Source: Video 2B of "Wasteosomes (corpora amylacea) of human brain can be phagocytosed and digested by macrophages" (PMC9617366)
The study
The authors purify wasteosomes (corpora amylacea, polyglucosan bodies that hold waste substances) from human cerebrospinal fluid collected post-mortem, add them to cultured macrophages derived from the human THP-1 cell line, and study how the two interact and which receptors might be involved.

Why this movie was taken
It belongs to the first set of time-lapse experiments, in which wasteosomes were stained with rhodamine-labelled concanavalin A, an external lectin that binds their sugars (red). Macrophages carry the vital tracer CFDA-SE (green). Where the two colours overlap, the image looks yellow or orange. The caption refers to three wasteosomes, which are not marked in the frames. Single panel, live confocal imaging at 37 °C with a 40x oil objective; one image about every 2 min, with the clock printed from 0 to 846 min. Three focal planes were recorded per field, so objects can leave focus; whether one plane is shown is not stated. No scale bar is visible.

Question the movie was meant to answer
What, if anything, happens over time to the wasteosomes and their red label, and to the macrophages near them?

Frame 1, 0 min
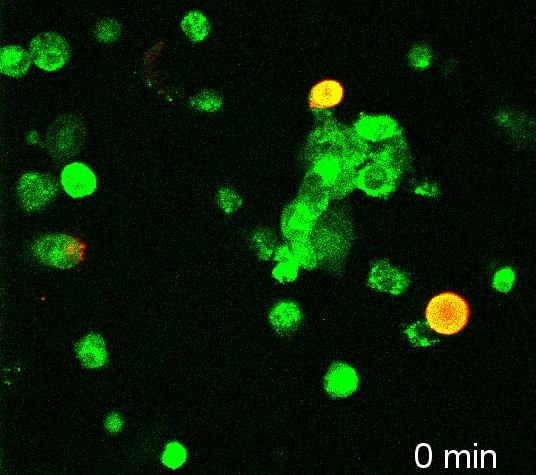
Macrophages are professional phagocytes: their surface receptors bind a target, actin pushes membrane around it, and the resulting phagosome fuses with lysosomes for digestion. Here THP-1-derived macrophages face wasteosomes, glucose-polymer bodies about as large as the cells themselves, so engulfing one would demand a lot of membrane. CFDA-SE marks the macrophages because intracellular esterases convert it to a fluorescent form that couples to proteins. Concanavalin A binds exposed glucose and mannose residues, so its rhodamine reports the wasteosome's sugar coat. The experiment asks whether macrophages take up, strip or break down these bodies.

At the start, contact already exists. One round, smooth wasteosome abuts a granular macrophage, and another, about two thirds as wide, sits against the edge of a large macrophage cluster. The larger one has a rim dominated by lectin label, as expected of lectin bound from outside. Both also give signal in the CFDA-SE channel; this could be autofluorescence, bleed-through or dye uptake, so overlap alone does not prove internalization. A third macrophage, away from the cluster, carries patchy lectin label at one pole, probably adherent or partly ingested material. A faint labelled arc runs from dots beside a small granular macrophage; its thin, curved form suggests a thread of sugar-rich material rather than a body. Most other macrophages are rounded and scattered, with no visible lectin. Lectin could itself promote adhesion by bridging to macrophage glycans.

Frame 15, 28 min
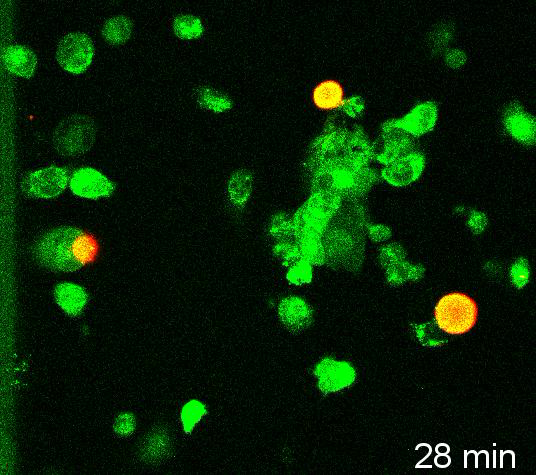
The macrophages are actively surveying, crawling and changing shape, but no wasteosome has been visibly engulfed or broken down. At the upper wasteosome, a small granular macrophage extends from beneath it to its flank, and by 24 min a lectin-positive wisp lies at their contact. This may be label or surface material being pulled off, though one faint wisp does not prove it.

The patchy lectin signal on the isolated macrophage resolves into a compact, rounded body set into its pole, so it is more likely a third wasteosome than scattered debris. It could be a forming phagocytic cup or simply the body coming into focus. Another macrophage has crawled up beside this pair, whether by attraction or chance.

A macrophage far from the cluster shows a small lectin-positive spot by 24 min, probably picked-up label. The faint arc is gone by then, removed or out of focus. The largest wasteosome keeps its size, rim and granular neighbour, so contact alone does not quickly erode it.

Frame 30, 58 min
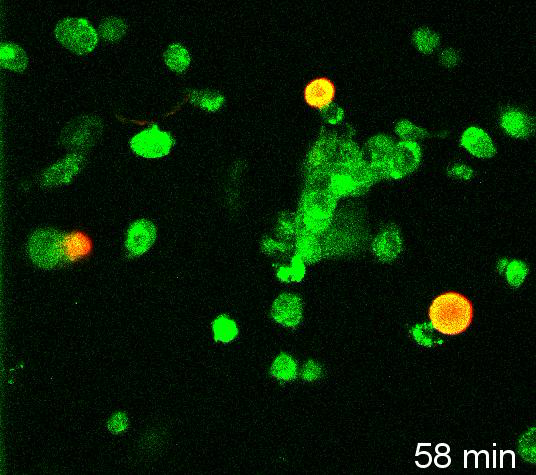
The macrophages are patrolling, and meeting a wasteosome does not commit them to engulfing it. The one that had crawled up to the pair with the third wasteosome touches or passes close to it around 38 min, then moves away, which weakens the idea of strong attraction. Another leaves the cluster, trailing a thin process, probably membrane still attached at its rear. The third wasteosome stays at its macrophage's pole but goes no deeper. It looks rounder and brighter around 38 min and patchier by 58 min, which a focus change could explain, so a closing cup is not supported.

From about 42 min a faint, lectin-positive strand lengthens from the same granular macrophage that bordered the arc at the start, and by 58 min a second macrophage points a small protrusion at it. It is probably the same thread returning to the imaged plane, of sugar-rich material or label-coated membrane, with the cell perhaps dragging it.

The two round wasteosomes keep their size and labelled rims, although the small macrophage under the upper one shifts along its surface.

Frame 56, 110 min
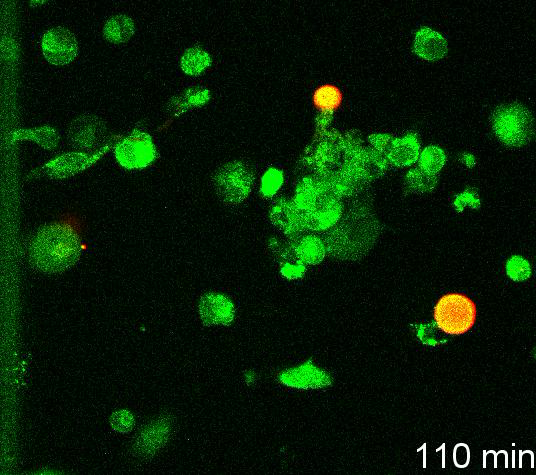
The macrophages are gathering on the lectin-positive strand rather than engulfing the round wasteosomes. The bright macrophage beside the strand touches it by 76 min and stretches along it by 84 min. The macrophage that had passed the third wasteosome crawls up to join it, carrying a tiny lectin spot at 76 and 92 min, perhaps picked-up label. By 110 min the strand's visible part is shorter and lies mainly between this group and the granular macrophage. The cells may be gripping, pulling or clearing it, although drifting focus could also hide it.

The third wasteosome dims at 84 min, recovers at 92 min, then fades again, so it has not simply been digested. Focus changes probably explain much of this. By 110 min its faint remainder lies farther around its macrophage, which suggests displacement, and a separate lectin-bright speck sits at the cell edge, possibly detached label.

The upper wasteosome's small macrophage now forms a stalk between it and the cluster. Neither round wasteosome shows clear erosion.

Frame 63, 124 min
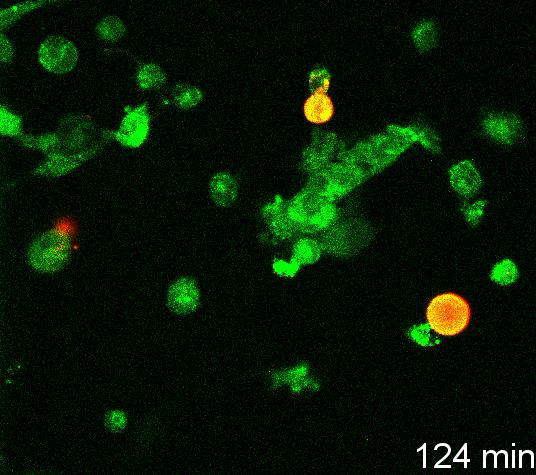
The small macrophage at the upper wasteosome changes sides and comes away carrying the wasteosome's lectin label. At 110 min it is a stalk on the cluster side. At 114 min a small protrusion appears at the opposite pole, and as it swells the stalk thins and is gone by 120 min, so the same cell has probably squeezed around the sphere, though a second cell arriving is possible. By 116 min the emerging cell body is lectin-positive, and from 120 min the label forms discrete patches, mostly along its edge. This is the clearest sign so far of concanavalin A, perhaps with bound sugars, being pulled off and taken up or gathered on the membrane. The wasteosome keeps its size and rim but shifts slightly toward the cluster, as crawling traction might cause.

The third wasteosome reappears, round and lying outside its macrophage; its brightness flickers with small field shifts, so its earlier fading was probably focus. Within the cluster, macrophages align into a straight-edged band, perhaps under shared tension.

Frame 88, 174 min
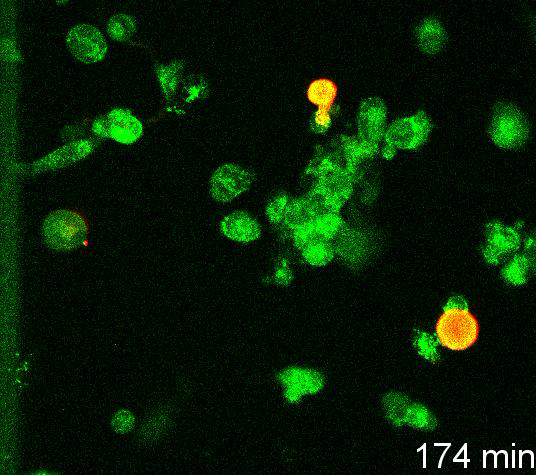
A second macrophage has now been drawn into contact with the largest wasteosome. A small cell leaves its neighbour, crosses open space by 140 min and is docked by 148 min, opposite the granular macrophage. Its fairly direct path suggests attraction, but chance remains possible. The body shifts slightly toward the newcomer, then away with its granular neighbour, probably under crawling forces. By 174 min the newcomer is a rounded cap without obvious lectin, so docking has not visibly stripped the coat.

At the upper wasteosome, the lectin-bearing macrophage stretches out by 140 min, showing label around a dark interior, perhaps a vacuole. It draws in tightly at 148 min, then travels around to the cluster side while the wasteosome shifts the opposite way, as if the pair pivots. A lectin-rich neck still joins them at 174 min, supporting continued label transfer without visible shrinkage.

The third wasteosome disappears again by 132 min; its macrophage keeps central lectin signal and an edge speck, so uptake versus focus remains unresolved. The cluster's straight edge loosens, so any shared tension was transient.

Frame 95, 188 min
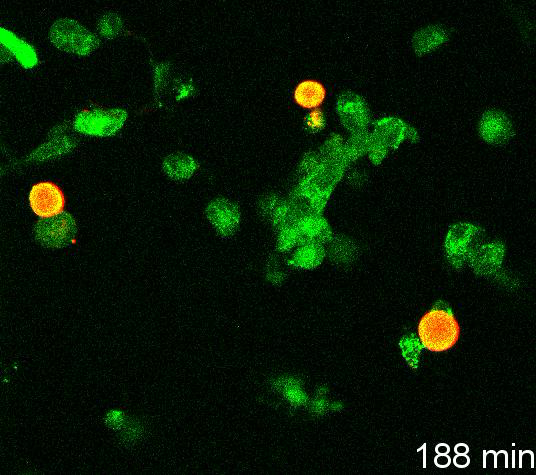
The third wasteosome returns as an intact sphere outside its macrophage. From 176 to 180 min a diffuse lectin patch grows at the macrophage's edge, and by 184 min it is a sharp, rimmed sphere. The pair has probably turned or the body has risen into the imaged plane; a different wasteosome arriving is less likely but not excluded. Its earlier disappearances therefore do not indicate uptake. The macrophage keeps internal lectin signal and its edge speck, so it may have taken label without swallowing the body.

At the upper wasteosome, the lectin-rich neck thins and draws in. By 188 min the sphere is smooth and round, meeting the small macrophage at a narrow contact, while patchy label stays with the cell. This strengthens the case that coat material is transferred while the core persists.

On the largest wasteosome, the newcomer probes, briefly extending two protrusions at 184 min, then shrinks to a low cap. It neither wraps the sphere nor acquires obvious label.

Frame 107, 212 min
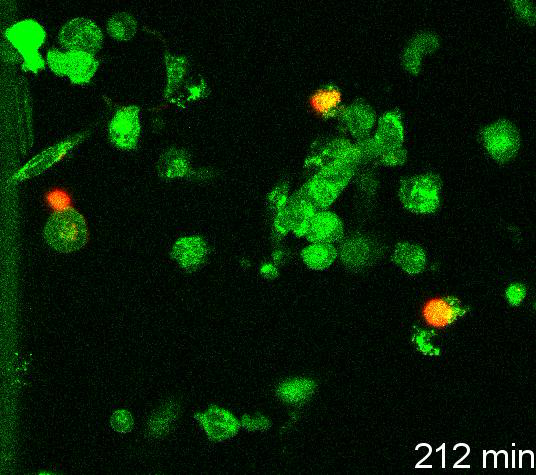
The small macrophage at the upper wasteosome shifts from a narrow grip to a broad one. Its lectin-bearing neck draws in by 204 min, and by 212 min granular cytoplasm lies on opposite sides of the body, as if the cell is spreading over it. This is the closest approach to wrapping so far, but one plane cannot show whether the body is enclosed.

All three wasteosomes look smaller by 208 to 212 min. Because widely separated bodies change together, a focal shift toward their caps is likelier than digestion. The newcomer on the largest one spreads along its flank and overlaps its edge at 212 min. A passing macrophage nears this contact around 204 min, then moves off without docking.

The elongated macrophage near the third wasteosome captures a lectin-bright particle, which lies beside the cell from 190 min, along it by 204 min, and fades to a trace at 212 min. A similar particle had flashed past at 180 min, so this is probably loose lectin-bound debris settling on the cell. The edge speck on the neighbouring macrophage is much smaller, was still in place at 180 min, and is back by 210 min after fading, so it is not the source.

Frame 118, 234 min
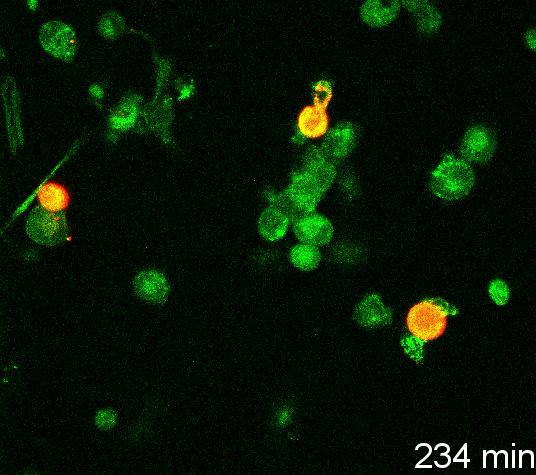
All three wasteosomes return to nearly their earlier smooth outlines by 216 to 224 min, which supports focus, not digestion, as the cause of their apparent shrinkage. The upper wasteosome's macrophage did not go on to wrap it: by 224 min the cell is drawn out on the side away from the cluster, joined by a lectin-rich neck, with label lining a dark interior. This resembles its 140 min form, so it probably alternates between spreading and pulling away, holding coat material on its surface or around a vacuole while the core stays intact.

The elongated macrophage beside the third wasteosome still carries its captured particle as a lectin streak at 216 min, then thins into a spindle that touches the body, or overlaps it, by 234 min. The particle is no longer visible on it by then, lost or out of plane.

A macrophage from beside the cluster crawls toward the largest wasteosome and stops short by 234 min; attraction is possible, but the newcomer already docked there still forms only a cap.

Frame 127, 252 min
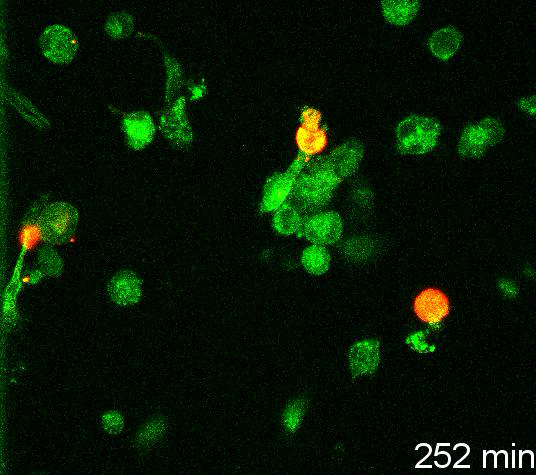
A second macrophage joins the upper wasteosome and seems to haul it in. By 244 min a cell on the cluster's flank has anchored a thick process to the body's near side. By 252 min the body lies closer to the cluster, as a contractile process would produce, and lectin specks dot the contact. Opposite, the first macrophage condenses into a compact lectin-rich lobe. A faint lectin line along a neighbouring cluster cell, visible from about 240 min, suggests coat material is also reaching that cell.

The spindle macrophage now clearly grips the third wasteosome. The body moves around its original partner, and by 252 min its blurred, tapering signal meets the spindle's tip. Pulling is likely; focus could explain the shrinkage and blur, so breakage or engulfment is unproven. A lectin-bright particle lies beside the spindle, against a small macrophage.

At the largest wasteosome, the newcomer changes place instead of letting go. Its cap thins and shifts along the surface between 244 and 250 min, and by 252 min a small lobe shows near the granular neighbour, so the cell has probably crawled around the smooth body or rolled it. The approaching macrophage retreats, weakening the case for attraction.

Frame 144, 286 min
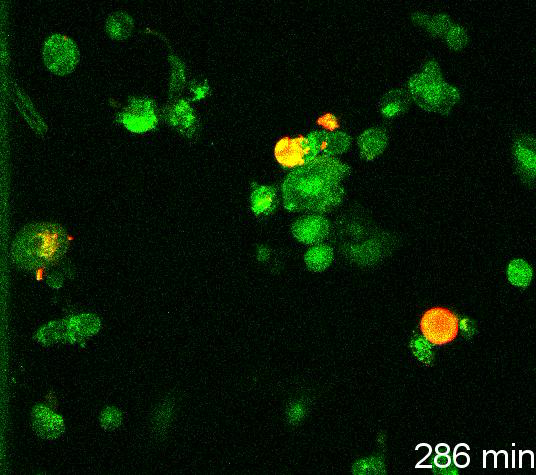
The small macrophage at the upper wasteosome appears to be peeling away its sugar coat. Its lectin-rich lobe stretches at 258 min, shrinks against the sphere by 264 min, and by 280 to 286 min sits apart as a compact clump. Granular cytoplasm and lectin specks lie between clump and sphere, whose cell-facing edge is now ragged while the opposite side stays smooth. Coat removal with the core persisting fits best, although one plane could hide a link. The cluster cell's anchoring process is lost by 268 min, so that grip was temporary.

The third wasteosome blurs into a haze at 264 min and vanishes by 268 min, after the spindle macrophage lets go. Drift out of focus is likelier than engulfment. The original partner's central lectin patch looks broader by 286 min, consistent with internalized label, though focus may contribute. The lectin-bright particle now lies at that partner's edge.

At the largest wasteosome, the newcomer holds on beside the granular cell and begins to take coat: from about 260 min lectin label appears at its contact, is strongest near 276 min and is still there at 286 min. The sphere stays smooth and strongly labelled, so the loss is small and stripping here is slower than at the upper body.

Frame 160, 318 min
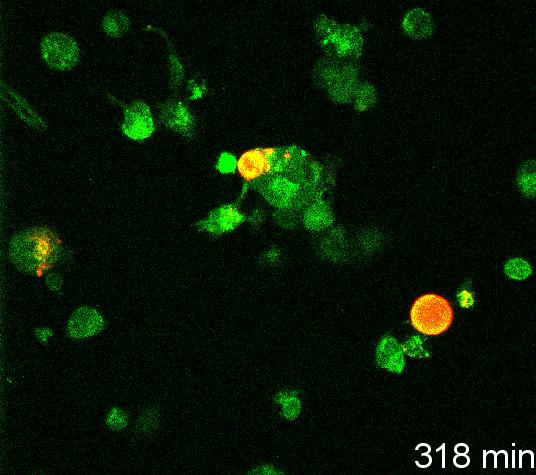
The macrophages are now spreading stripped coat material through their group and leaving intact bodies behind. The lectin-rich clump moves along the cluster's far edge, stretches by 302 min and has split into two pieces by 312 min, one on a granular, label-filled cell. By 318 min neither is visible there, through uptake, dispersal or loss of focus. The upper wasteosome remains round, with label still drawn from it into the granular macrophage, so the core continues to persist.

A flank macrophage probes this body repeatedly. Its process reaches toward the body at 292 min with lectin specks along it, then is lost, and a thin process extends again by 314 to 318 min. The cell itself holds a lectin spot from about 310 min, so it has probably collected some coat. A compact bright macrophage also reaches the outer side.

Both macrophages on the largest wasteosome let go, the granular one by about 302 min and the newcomer by 318 min. The newcomer shows a lectin-rich neck to the body at 290 min and a compact internal or surface patch by 312 to 318 min, so it leaves with coat it had been drawing off. The sphere still looks smooth, so any loss is small. Another macrophage crawls up from 296 min but meets the granular cell, not the body.

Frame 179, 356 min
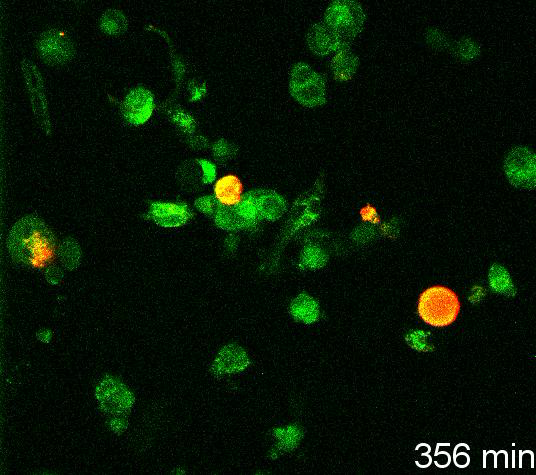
The macrophages are now carrying stripped coat material away from the cluster. The lectin-rich clump, unseen at 318 min, reappears faintly at the cluster's far edge by 330 min, and by 336 min it is a bright mass joined to a label-filled cell. The pair leaves the cluster by 344 min, and at 356 min a compact remnant sits beside a dimmer macrophage. Its earlier loss was therefore probably focus, not dispersal.

The upper wasteosome's granular, lectin-bearing partner is still attached at 344 min but gone from this plane by 350 min. Other cluster cells now press against the sphere, which shifts with them and remains nearly round, so the core persists. The cluster itself loosens, and an elongated macrophage spreads out from it.

At the largest wasteosome, lectin specks lie where the granular macrophage meets its neighbour from 324 to 336 min, so the granular cell probably took coat too. The neighbour then leaves without obvious label, and the sphere stays smooth. The third wasteosome remains unseen. The loose lectin particle merges with its macrophage's label patch, which is broader by 356 min, so captured debris probably adds to that patch.

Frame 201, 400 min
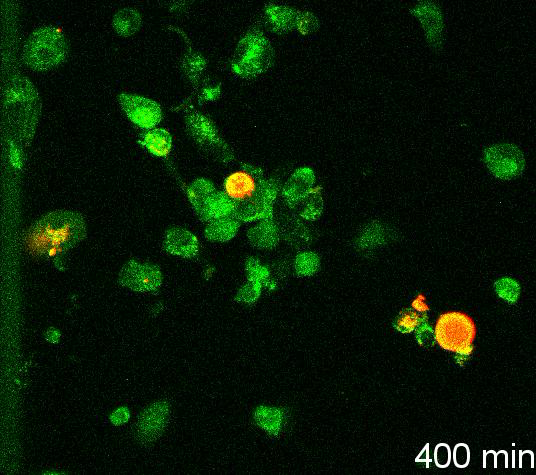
The macrophages that had released the largest wasteosome return to it and resume drawing off its coat. The newcomer reaches its flank by 364 min and works around to the underside, while the granular cell closes in again and touches it by 386 min. By 400 min the newcomer's contact carries a bright, lectin-positive bulge, the clearest sign yet of stripping here, although the body stays round.

The label-filled macrophage from the cluster crawls to this same site. Its clump stretches into a neck at 364 min, separates by 370 min, yet keeps following the cell, probably through a thin tether or out-of-plane membrane. By 400 min both lie beside the granular cell, so attraction or cell-cell contact is possible.

At the upper wasteosome, a macrophage arrives from outside the cluster and curves along its flank by 386 min. Cluster cells now cup much of the body, but its exposed side argues against complete engulfment. Beside the third wasteosome's macrophage a diffuse lectin haze grows from about 388 min, next to the cell's more spread label patch; the body is probably nearing the imaged plane again.

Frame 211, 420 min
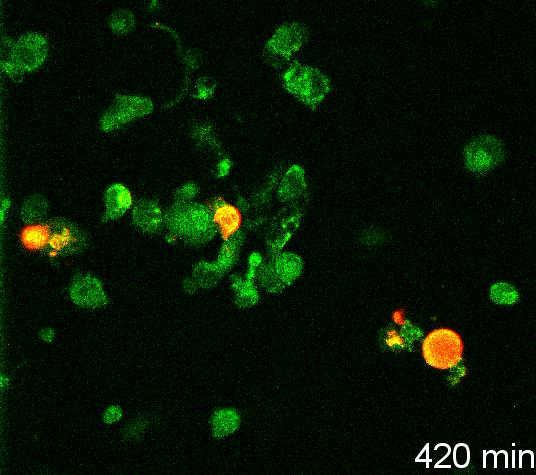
The macrophages are pulling hard on the upper wasteosome, and its lectin-labelled surface yields at the contact. An elongated cluster cell attaches below it, and by 410 min the sphere's outline tapers to a point on that cell. Faint lectin label runs into the cell's process by 414 to 416 min, and the body moves toward it relative to the largest wasteosome. The taper persists to 420 min, with ragged lectin wisps on another side, so coat is probably being drawn out at two contacts. One plane cannot show whether the core itself deforms.

On the largest body, the newcomer's lectin-positive bulge comes away by 410 min and stays with that cell as a patchy, partly labelled lobe, which supports stripping. The sphere remains round, and the lobe nearly touches it again by 420 min.

The third wasteosome reappears from 404 min and sharpens outside its macrophage, whose internal label remains separate. Its long absence was therefore probably focus, not engulfment.

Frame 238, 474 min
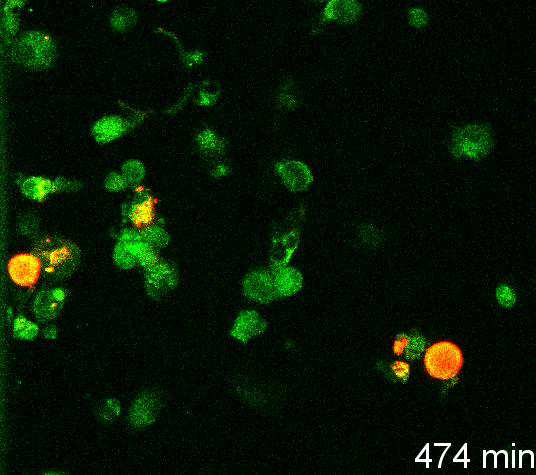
The macrophages around the upper wasteosome stretch its lectin label between opposing cells until the body slips out of view. By 438 min label extends from opposite sides of the sphere, into a granular lobe and toward the elongated macrophage. By 456 min a lectin-rich mass adjoins the sphere, which tapers again at 464 min, as opposing pulls could produce. Between 470 and 472 min the sphere, the label beyond it and the elongated macrophage all vanish together, while the labelled mass on the granular cell stays. A joint loss within 2 min fits lifting or pulling out of the imaged plane better than collapse or engulfment. The ragged mass seen at 474 min is therefore probably stripped coat held by the granular cell, not the body itself.

A labelled macrophage reaches the cluster with a long process at 464 min, then loses that contact by 474 min, so the link is transient.

The third wasteosome stays round outside its macrophage. A nearby cell carries lectin specks from 438 min, probably acquired coat material. The newcomer separates from the largest body at 428 min and touches again by 438 min; that body remains round, with no lasting shrinkage.

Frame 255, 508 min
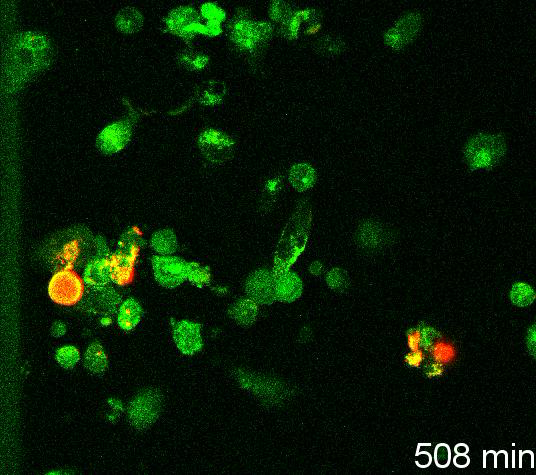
The upper wasteosome returns to view intact, and macrophages converge on it. The labelled mass left on the granular cell stretches along it at 480 min and thins to edge specks by 492 min. From 494 min label swells at that cell's edge, and by 500 min a rounded body stands there, only slightly narrower than the upper wasteosome was at the start. The body had therefore left the plane rather than broken up, while the thin specks show how much label the cell itself holds. By 508 min it looks ragged again among crowding cells. The label-carrying macrophage crawls in by 502 min, and a speckled cell from beside the third wasteosome spreads toward the group; recruitment is plausible, but chance crawling could contribute.

The cells now bridge this body and the third wasteosome, which stays round. From about 486 min, label at its contact runs toward its partner's internal patch, supporting coat uptake without engulfment.

The largest wasteosome appears to shrink sharply after 496 min and its signal becomes mostly lectin, as a section through its lectin-rich cap would. Focus is likelier than digestion, though labelled cells surround it.

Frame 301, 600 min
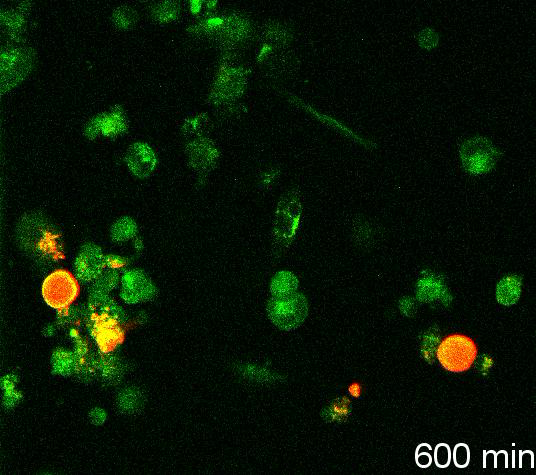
The macrophages now handle the wasteosomes with very different outcomes. At the upper one, they keep pulling on a deformable body: it rounds up by 538 min to within about a tenth of its starting width, then becomes angular from 554 min as it moves away from its earlier position. Its granular cell shows label ringing an unlabelled interior at 570 to 584 min, probably coat on membrane or around a vacuole. By 600 min the mass is ragged and lectin specks extend among neighbouring macrophages, consistent with fragmentation of the coat and shared uptake, though focus limits size estimates.

The largest wasteosome, small or nearly invisible for most of 504 to 562 min, returns as a large, smooth sphere by 584 to 600 min, so focus rather than digestion explains its loss. The label-filled macrophage leaves it by 570 min, followed by its compact lectin particle, probably tethered coat; two other macrophages remain attached.

The third stays round. The lectin neck to its partner breaks into fragments, and specks gather at a new contact opposite by 600 min, suggesting fresh stripping.

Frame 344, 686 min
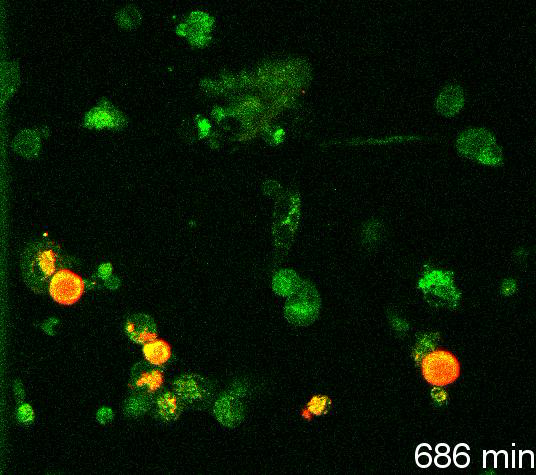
The macrophages strip more of the upper wasteosome's coat and then spread apart, carrying lectin label with them. They draw the ragged mass into a point by 614 to 628 min, probably by traction. From 644 min it shortens while lectin patches collect in the cells around it. By 686 min a compact, rounded body, about a tenth narrower than at the start of the movie, sits between two macrophages holding label patches, and a nearby cell is speckled. Much of the raggedness at 600 min was therefore probably stripped coat around a surviving core. A little core may have been lost, but focus could produce so small a difference.

The third wasteosome gives up label through a short neck that ends in a lectin-rich bulge on a small macrophage, visible from about 650 to 680 min. By 686 min that contact is gone and the cluster has pulled away, while the original partner presses against the still-round sphere, its internal label persisting.

The largest body stays smooth as its small, speckled macrophage works around its flank. The macrophage that left it condenses into a strongly lectin-positive cell, repeatedly touching its trailing particle, consistent with a tether.

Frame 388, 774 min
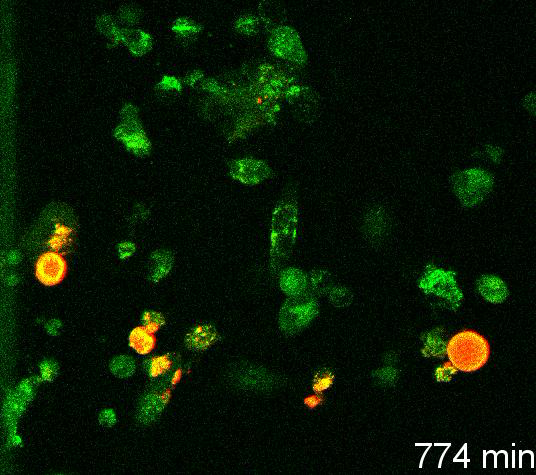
The macrophages are stretching stripped coat material until it breaks, and sharing the pieces, while the cores persist. Below the upper wasteosome, lectin label held by a macrophage extends by 730 min into a long strand curving along neighbouring cells. By 744 min it is in pieces, and by 774 min a patch and several fragments lie apart from the sphere, some along an elongated macrophage. Opposing traction on a cohesive, lectin-bound layer could do this. The sphere keeps roughly its 686 min size, so the strand is probably coat rather than freshly torn core. A speckled macrophage crawls off, joined to the same label by a thin lectin thread at 718 to 728 min that is gone at 730 min. Specks line the gap again at 742 to 744 min, and probably the same cell is back near the group by 774 min.

A granular macrophage spreads against the third wasteosome at 700 min, then retracts without obvious label, whereas the original partner's internal patch becomes a ragged neck reaching the sphere, with a gap again from about 760 min. The largest body dips in size mainly near 730 min, probably through focus; by 774 min a lectin-bright bridge joins it to its small macrophage, suggesting renewed stripping.

